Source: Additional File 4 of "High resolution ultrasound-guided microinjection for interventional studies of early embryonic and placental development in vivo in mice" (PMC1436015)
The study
The authors expose a short segment of uterus of an isoflurane-anaesthetised pregnant CD-1 mouse in a PBS-filled dish, image it with high-frequency ultrasound, and test whether chosen regions of the early conceptus can be targeted with a glass micropipette.

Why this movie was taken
It demonstrates one injection attempt at embryonic day 7.5, with the exocoelomic cavity as target. The injectate is 13.8 nL of 3 µm fluorescent beads in saline, delivered at 23 nL/s. Single greyscale panel from a 40 MHz probe: bright means strong echo, dark means weak echo; bead fluorescence is not shown, but beads can reflect ultrasound. A silicone uterine stabilizer is on the right; the pipette works from the opposite side. Resolution about 50 µm; smallest scale divisions 100 µm, numbered in mm. 34 frames/s; the printed clock runs from 3:34:40 to 3:34:46 PM.

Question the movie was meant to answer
How do the pipette, the uterus and the conceptus move relative to one another during the procedure, and does the appearance of the target region change?

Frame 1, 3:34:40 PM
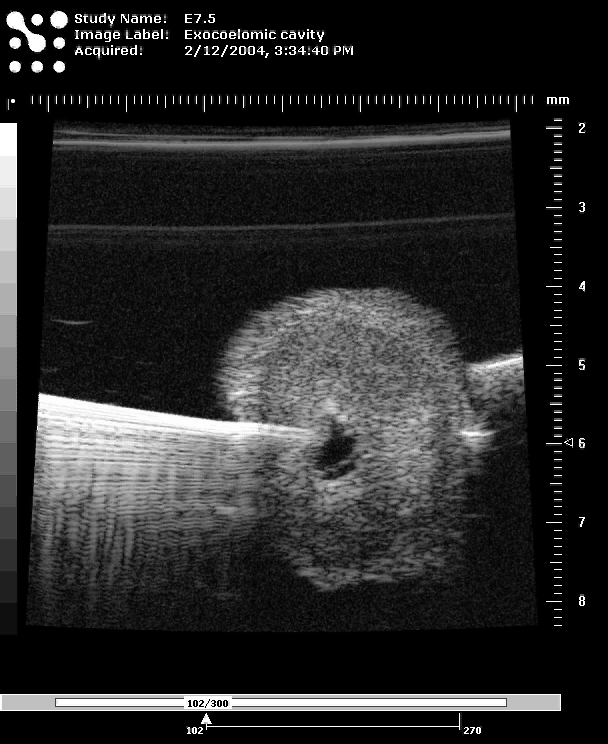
The conceptus is an early embryo with its extraembryonic membranes, embedded in decidua, the uterine stroma that the mother remodels after implantation to support and enclose it. Myometrium surrounds the decidua. At E7.5, work on dissected embryos shows that mesoderm-lined spaces merge into the exocoelomic cavity, bounded by amnion on the embryo's side and chorion on the placental side; the allantois grows across it toward the chorion. The experiment asks whether a pipette can cross the maternal tissue and deliver beads into this fluid without displacing or collapsing it.

Here the cell-dense uterus and decidua scatter sound throughout a swelling about 3 mm wide, while fluid in the conceptus returns little echo, leaving a cavity roughly 0.4–0.5 mm across and 0.7–0.8 mm deep. A thin echogenic strip crosses its lower part, possibly a membrane or the embryo's edge, though at 50 µm resolution I cannot identify it or confirm which cavity is the large one.

The pipette has already passed about 1 mm inside the uterine outline, and its visible end lies at or just short of the cavity wall. The cavity is open and echo-poor, with no bead-like echoes, so there is no sign yet of injection. The stabilizer braces the opposite uterine wall.

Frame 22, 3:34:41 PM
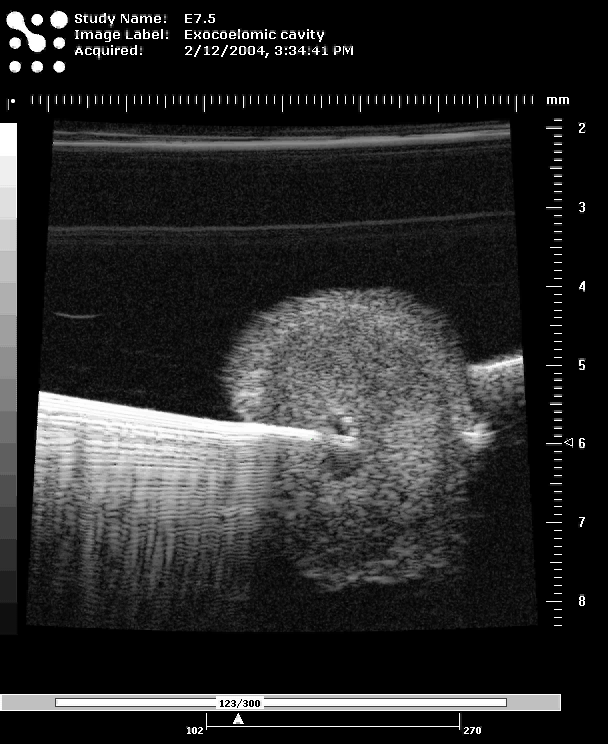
The pipette is being driven through the fluid space of the conceptus. Glass, uterus and cavity hold still to within about 0.03 mm for roughly 0.4 s. Then the shaft advances about 0.5 mm in a quarter of a second, and its end passes from the near cavity wall almost to the far wall. The near uterine wall and the decidua above the cavity are pushed only about 0.1 mm toward the stabilizer, so the glass pierces and slides through most of this tissue rather than carrying it along.

The fluid beneath the shaft turns grey within roughly a tenth of a second, leaving a small dark pocket above. Evenly spaced lines parallel to the shaft run through that grey, as expected from reverberation off glass that now overlies the fluid. Beads could add to it but are not needed to explain it. Two bright echoes at the cavity's upper edge were already there before the tip entered, so they are probably tissue. Collapse is unlikely, since a faint lower outline persists. The injectate would be perhaps a sixth of a cavity this size, so even a successful injection would cause little swelling.

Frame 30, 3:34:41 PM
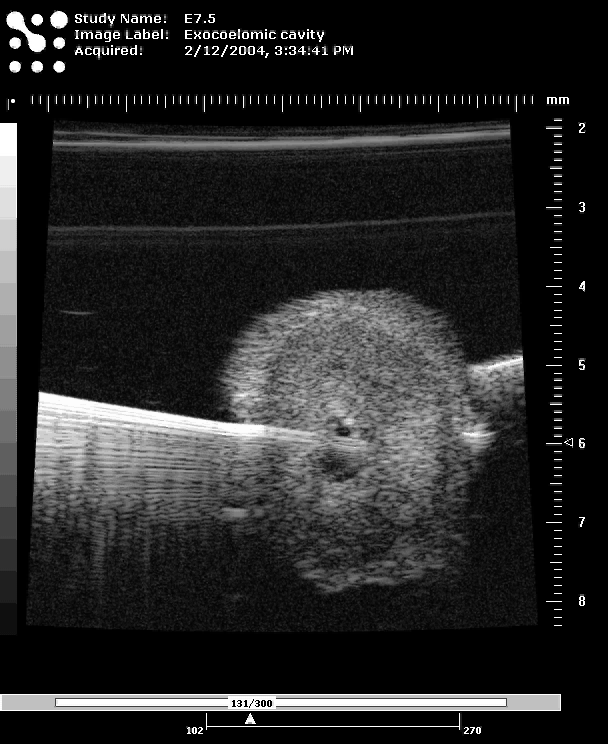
The pipette reaches its deepest point and stops there, with the conceptus's fluid space still open around it. The shaft advances about another 0.15 mm, almost all of it within 0.2 s, and then holds. Its tip now lies at the far cavity wall or up to about 0.1 mm beyond it. The uterus and decidua shift by no more than about 0.03 mm during this last advance, so soft tissue lets the fine glass slide through and is hardly pushed against the stabilizer.

The lower part of the cavity turns echo-poor again, about 0.4 mm wide, each time the inner shaft's echo weakens, while the small dark pocket above persists. Together they still span roughly the original depth, separated by a grey band where the glass crosses the fluid. Beads of 3 µm could not settle out and return on this timescale, so the grey is mainly reverberation from the glass. The shaft brightens and dims while it is moving inward or holding, which fits small sideways movement relative to the beam. Delivery into the exocoelomic cavity is unproven.

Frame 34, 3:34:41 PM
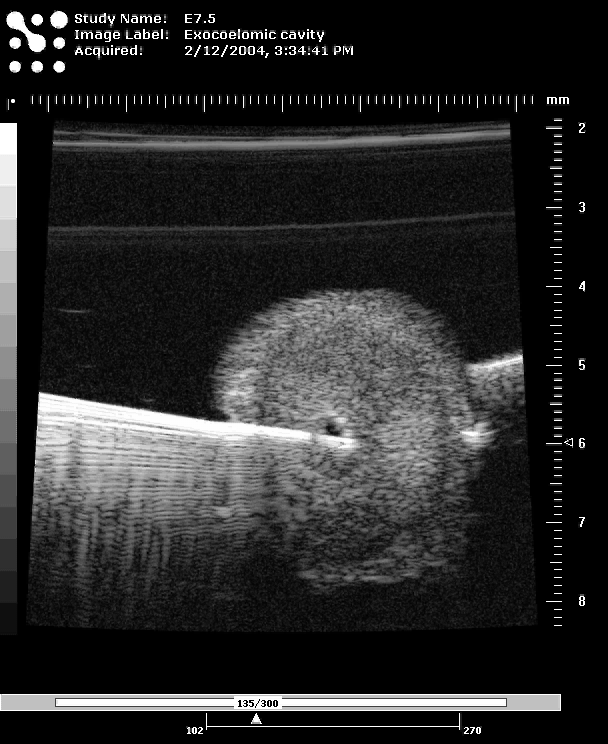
The pipette is being pulled back, and the uterus and conceptus are drawn along with it. After holding for a few frames the shaft retreats about 0.2 mm in less than a tenth of a second. The near uterine wall and the tissue around the upper pocket follow by a little under 0.1 mm, and tissue below the cavity by about 0.05 mm, while the stabilizer and the wall resting on it stay put. Soft decidua is therefore gripping the glass, stretching and partly slipping along it. Elastic recoil of tissue pushed inward by the thrust probably adds to the movement.

The lower fluid space stands out as a clear dark round when the inner shaft fades, then turns grey within two frames as the shaft brightens again, now as one nearly continuous echo ending just past the pocket. This coupling shows that the space is masked by the glass rather than filled. Bead delivery remains unproven, and nothing suggests that the cavity has collapsed.

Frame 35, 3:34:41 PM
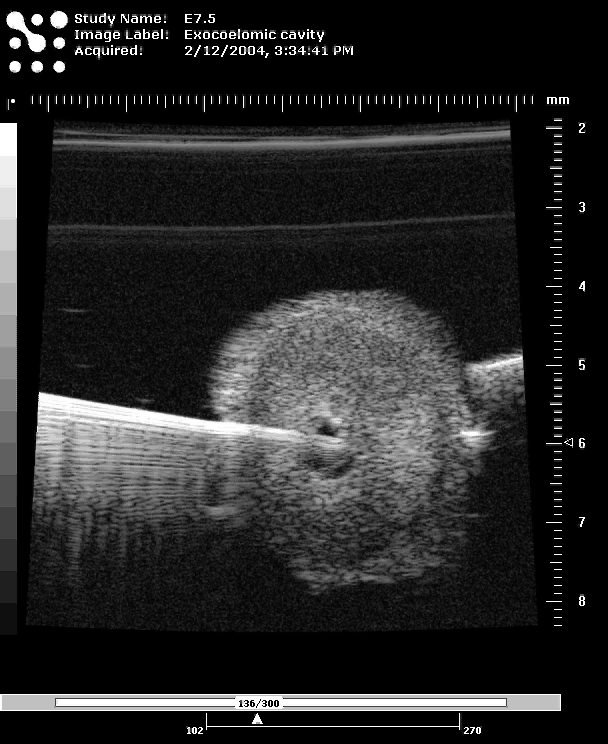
The pipette continues to withdraw and keeps dragging the uterus and conceptus toward its own side. Within one frame interval, about 30 ms, the shaft retreats about 0.1 mm. The near uterine wall and the small dark pocket shift 0.05–0.1 mm with it, while the stabilizer and the wall against it stay still. The tissue between them is therefore stretching slightly, as compliant decidua would while gripping retreating glass; elastic recoil from the earlier thrust may help.

The lower fluid space reappears as a dark crescent as soon as the pipette's last half millimetre or so fades. That loss is several times larger than the shaft's own movement, so most of it is the inner shaft leaving the beam rather than leaving the tissue. Fine parallel lines persist inside the crescent, as residual reverberation would produce, which strengthens the masking explanation. The cavity remains open on both sides of a faint echogenic band, probably the tip itself, so delivery is still unproven.

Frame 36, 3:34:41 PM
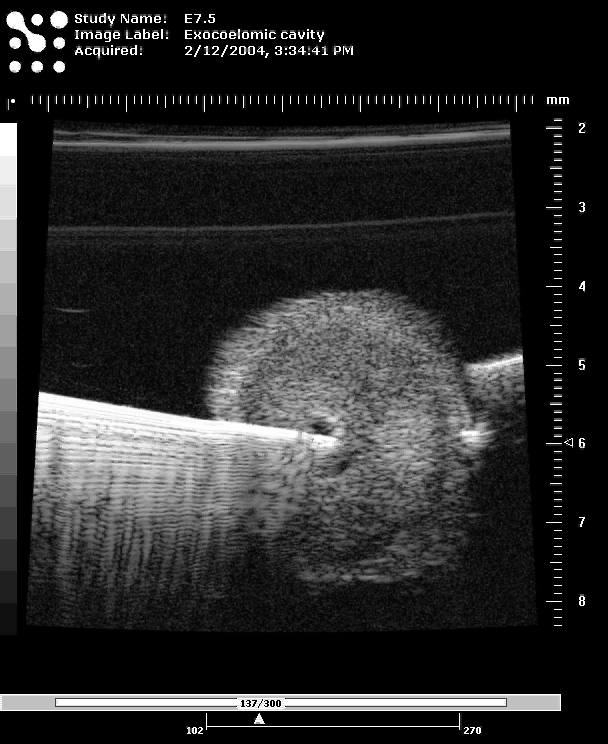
The pipette retreats quickly while its tip remains inside or alongside the conceptus. In one frame interval the shaft moves back about 0.15 mm, faster than in the previous interval. The near uterine wall and the small dark pocket follow by only about 0.05 mm, while the wall against the stabilizer barely moves. The glass is therefore now slipping through the decidua more than dragging it, probably because the stretched tissue pulls back against friction along the shaft.

The shaft's last half millimetre brightens again, ending about 0.2 mm past the pocket's centre, where the faint band lay. So that band was probably mostly pipette tip, and its brief disappearance was loss of beam alignment on top of a real but smaller retreat.

Most of the lower fluid space turns grey as shaft reverberation returns, leaving a small dark remnant beneath the tip. The cavity is probably masked rather than filled or collapsed, and bead delivery remains unproven.

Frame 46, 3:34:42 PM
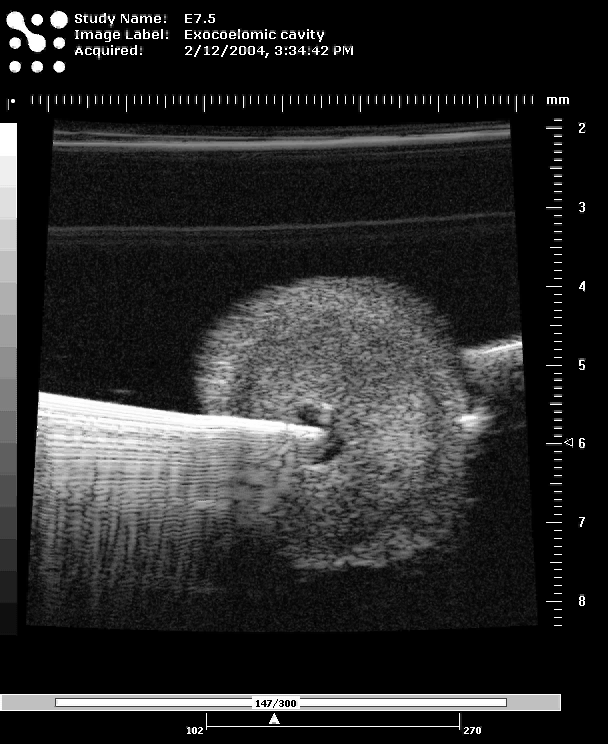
The conceptus comes to rest around the withdrawn pipette and is then lifted as part of a wider movement of the uterus, with its fluid space open. The shaft creeps back less than 0.1 mm, pauses, and retreats about another 0.1 mm just as the lift begins. That returns it close to where it stood before the thrust, yet the near wall has followed and lies about a quarter of a millimetre closer to the pipette's side than it did then, so more of the tissue is threaded onto the glass.

The organ then rises about 0.15 mm toward the probe within about 60 ms, and the stabilizer by the same amount. Because the support moves with the organ, a maternal breath is probable, though I cannot see her chest and handling of the dish could do the same. The pipette tip rises only about 0.1 mm and the outermost shaft hardly at all, so the decidua bends or pivots the fine glass.

Echo-poor fluid now wraps around the tip, linking the upper pocket to the lower crescent across nearly the original depth, which favours a tip inside the cavity. No lasting bead echoes or swelling appear, so delivery remains unproven.

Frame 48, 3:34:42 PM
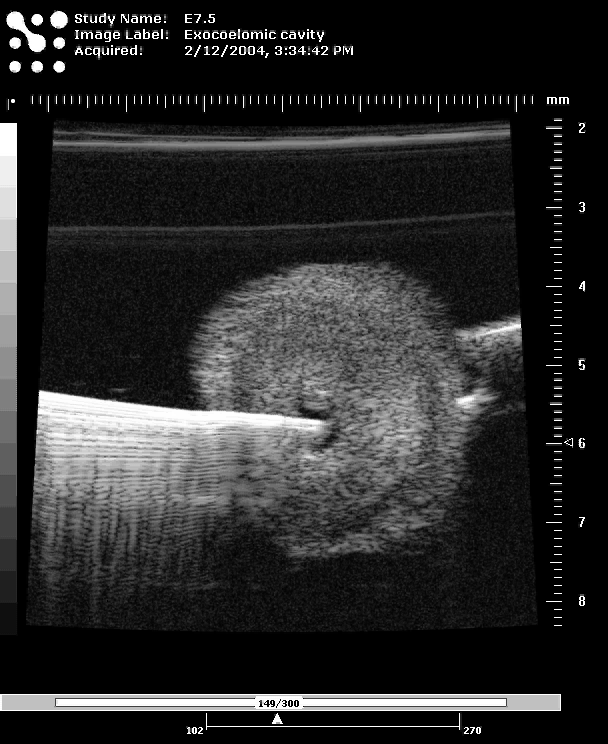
The uterus is still being lifted together with its support, and the conceptus is pulled up against the pipette. Over about 60 ms the stabilizer rises roughly 0.25 mm and the upper uterine wall about 0.17 mm, mostly in the first half, so the movement is slowing. A maternal breath remains the likely driver. The near wall and the cavity also shift up to about 0.05 mm toward the pipette's side.

The pipette limits this motion locally: its tip rises only about 0.1 mm while the cavity around it rises about 0.15 mm, and the outermost shaft barely moves. Decidua therefore bends or pivots the glass while shearing and slipping past it. The fluid crescent between tip and far wall looks thinner although the shaft does not advance, so the tissue movement itself slightly deepens the penetration.

The echoes marking the cavity's top and bottom keep their spacing, about 0.8 mm, so it shows no collapse or swelling. Bead delivery remains unproven.

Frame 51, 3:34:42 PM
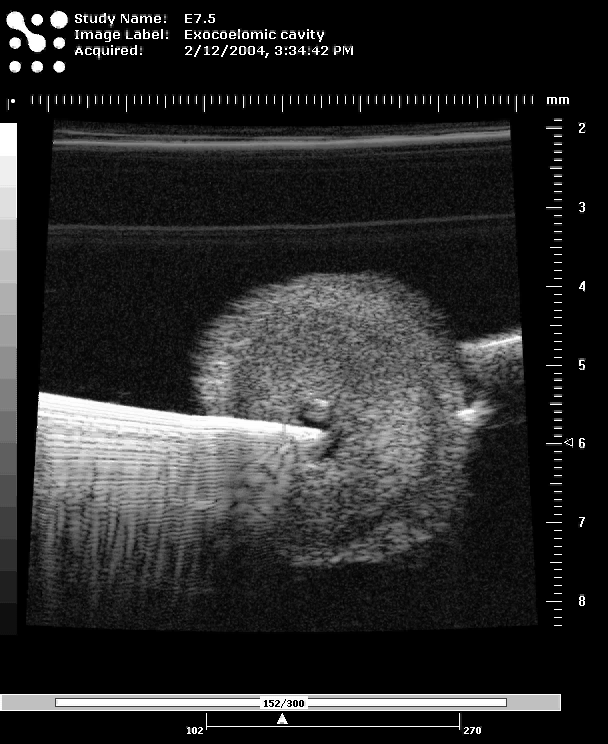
The upward displacement of the uterus has reversed, and the conceptus is sinking back with its support. The organ nearly pauses, then descends mostly within the last 30 ms, by 0.1–0.15 mm, while the stabilizer falls slightly farther, about 0.15–0.2 mm. This quick rise, brief plateau and fall of organ and support together strengthens the maternal-breath reading, with expiration probably beginning, although handling of the dish is not excluded.

The pipette's outermost shaft again barely moves, but its tip descends about 0.1 mm, close to the cavity's own shift, so decidua is probably still steering the fine glass. The shaft neither advances nor retreats, and the near wall and cavity keep their sideways position to within about 0.02 mm, so the tip's depth in the tissue is essentially unchanged.

The cavity's top and bottom echoes remain about 0.8 mm apart, centre to centre. The cavity therefore shows neither collapse nor swelling. No lasting bead echoes fill it, so delivery is still unproven.

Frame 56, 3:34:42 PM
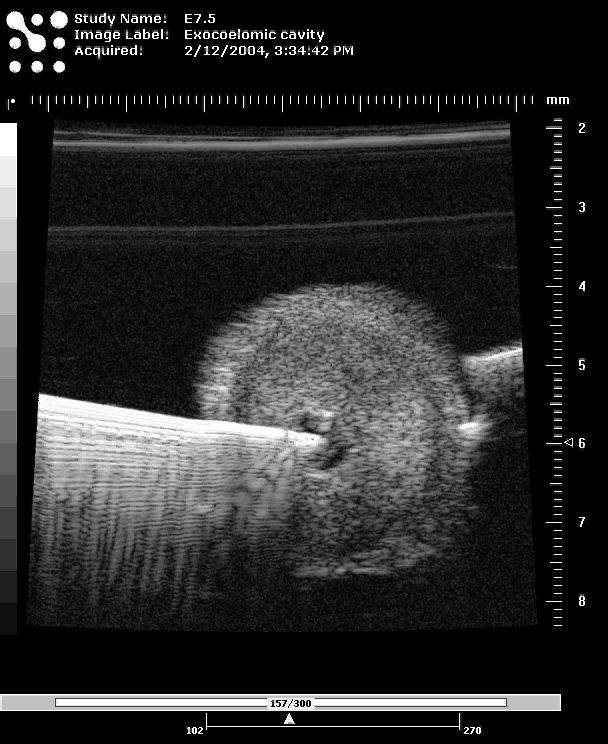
The uterus and its support are settling back to rest, and the conceptus slides a little along the pipette. Over about 150 ms the stabilizer descends a further 0.2 mm and the upper uterine wall about 0.15 mm. Most of this comes in the first half, then the movement slows. With the earlier fall, this cancels most of the rise, so the vertical displacement was largely elastic. This fits passive recoil at the end of a maternal expiration, though her chest is out of view.

The shaft does not move along its axis and the tip drops only about 0.1 mm, so the decidua slips past the glass while bending it a little. The near wall and cavity shift about 0.05 mm away from the pipette and the fluid crescent beyond the tip widens slightly, undoing part of the breath-driven deepening. The near wall nevertheless stays slightly closer to the pipette's side than before the lift, probably because friction holds tissue that was drawn back with the glass.

The cavity's top and bottom echoes stay about 0.75–0.8 mm apart, so it neither collapses nor swells. No persistent bead echoes appear in the fluid, leaving delivery unproven.

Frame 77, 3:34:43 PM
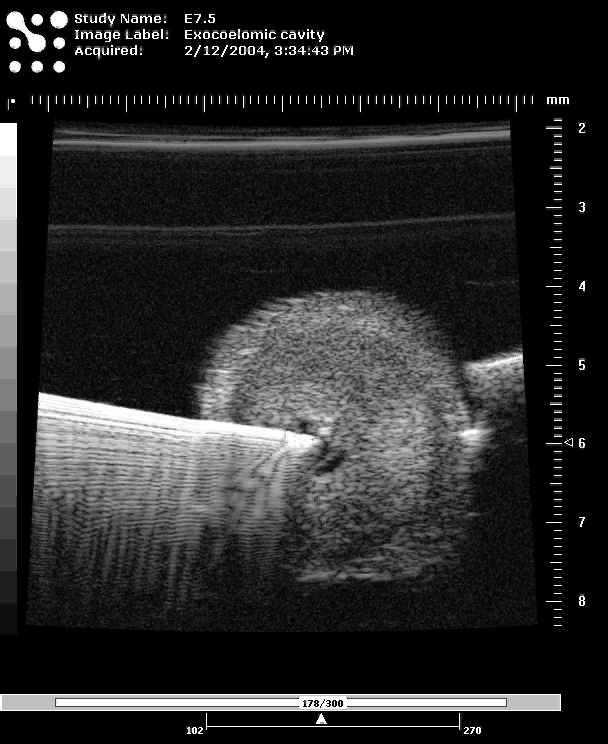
The uterus and conceptus are creeping back to rest, which is probably the slow, viscous end of the recoil after the maternal breath. Over about 0.6 s the upper uterine wall, the stabilizer and the wall resting on it sink together by only about 0.05–0.1 mm, gradually and without another quick rise. A breath-free pause this long fits slow breathing under isoflurane, though her chest remains out of view.

The pipette backs off by about 0.07 mm, mostly about halfway through, and then holds, with its tip still inside or against the cavity. This could be a small adjustment by the operator or relaxation of the holder. The near wall does not follow, so the glass slips through the decidua. The pocket above the tip shrinks while the lower crescent stays dark, and one of the two echoes beside the pocket becomes brighter. Both echoes were present before the tip entered and they flicker from frame to frame, so a slight change in beam alignment explains this better than beads. This quiet period is as long as the planned injection, yet no lasting bead cloud or swelling appears, so delivery remains unproven.

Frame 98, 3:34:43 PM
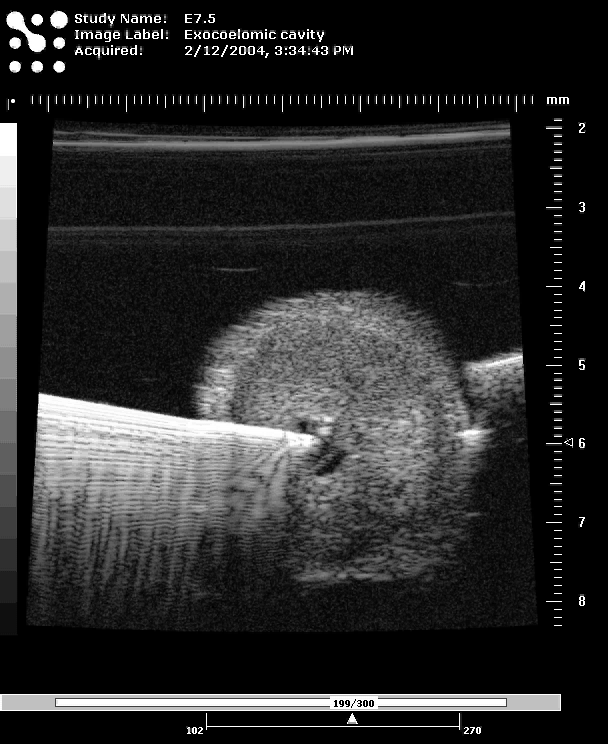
The uterus and conceptus are now essentially at rest, so the slow recoil after the probable breath has run its course. Over another 0.6 s or so, the upper uterine wall, the near wall, the stabilizer and the wall resting on it all hold position to within about 0.02 mm. The pipette holds equally still, so tissue and glass are balanced, with friction presumably keeping the decidua where it came to rest along the shaft. This lengthens the quiet pause, which still fits slow breathing under isoflurane.

The pipette tip stays inside or against the cavity, between the small upper pocket and the lower crescent, and decidua holds its shape around the glass. The two echoes beside the pocket flicker from frame to frame without any trend, so they say little about beads. The echo-poor crescent neither fills, widens nor closes. The cavity therefore tolerates the resting pipette without visible collapse, but nothing here shows delivery.

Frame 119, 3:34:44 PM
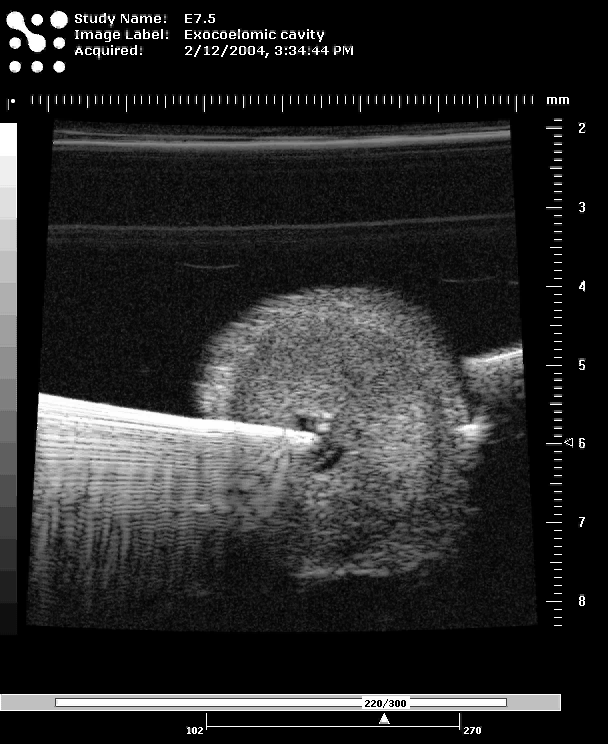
The uterus and conceptus have begun to rise again, probably with the next maternal breath. They stay nearly at rest for most of the 0.6 s, then in roughly the last 0.1 s the upper uterine wall lifts about 0.05 mm and the stabilizer, with the wall resting on it, slightly more. The organ and its support again move together toward the probe, 2.2 s after the first lift began. That spacing corresponds to about 27 breaths a minute, slower than the 40–45 a minute used elsewhere to mark deep isoflurane anaesthesia in mice (PMC10769950), so it is plausible only if she is deeply anaesthetised. A companion recording of an E7.5 conceptus with no pipette shows a similar quick rise and slower fall, so the glass is not needed to cause the movement. Only the onset is visible so far.

The pipette does not advance, and its tip rises by a little under 0.05 mm, so the decidua is already starting to lift the fine glass. The pocket above the tip looks slightly larger and the crescent below slightly shallower, which could be tissue slipping up past the tip or a small plane change. The fluid remains echo-poor, with no sign of bead delivery or collapse.

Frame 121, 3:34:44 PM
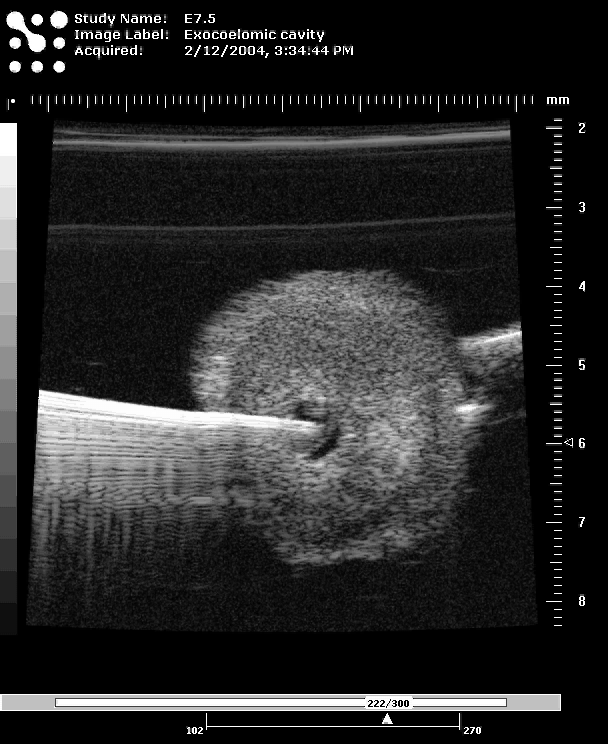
The uterus is now rising quickly with its support, and the conceptus is carrying the pipette tip with it. Over about 60 ms the upper uterine wall lifts roughly 0.2 mm and the stabilizer about 0.25 mm, with most of the motion in the second 30 ms, while the near wall shifts a little under 0.1 mm toward the pipette. This repeats the first lift in size and speed about two seconds later, which strengthens the maternal-breath reading, though her chest remains out of view.

The outermost shaft rises only about 0.05 mm, the shaft at the uterine wall about 0.1 mm and the tip about 0.15 mm, so the decidua bends or pivots the fine glass upward. The tip still lags the surrounding tissue, which therefore slips past it a little.

Echo-poor fluid again curves around the tip, linking the pocket to the crescent, consistent with a tip inside the cavity. The echoes beside the pocket fade, as they did in the first lift, probably through a plane change. The cavity stays about 0.7 mm deep, without collapse or evidence of bead delivery.

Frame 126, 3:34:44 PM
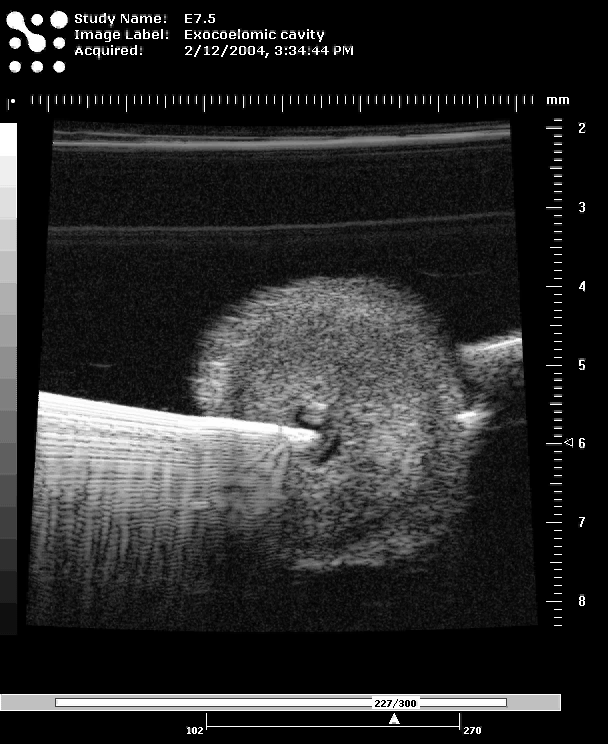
The uterus and its support complete the second lift and begin to sink back, carrying the conceptus down. They rise another 0.05–0.1 mm within about 30 ms, pause for roughly 60 ms, then fall: the upper uterine wall by about 0.15 mm and the stabilizer by up to 0.2 mm. The first cycle had the same quick rise, brief plateau and fall, which strengthens the maternal-breath reading, with expiration probably starting, though her chest is out of view.

The pipette tip drops about 0.15 mm from the peak, nearly as far as the cavity around it, and the shaft at the uterine wall about 0.1 mm, while the outermost shaft barely moves. Decidua is therefore still steering the fine glass, with little slip during this fall. During the pause the inner shaft echo thickens and reverberation spreads beneath it, probably because tissue motion brings more of the glass into the beam.

The upper echo beside the pocket brightens again as the organ sinks. It dims and returns with the lift, which points to a plane change rather than to beads. The pocket and crescent stay echo-poor, with no collapse, swelling or spreading bead cloud; delivery remains unproven.

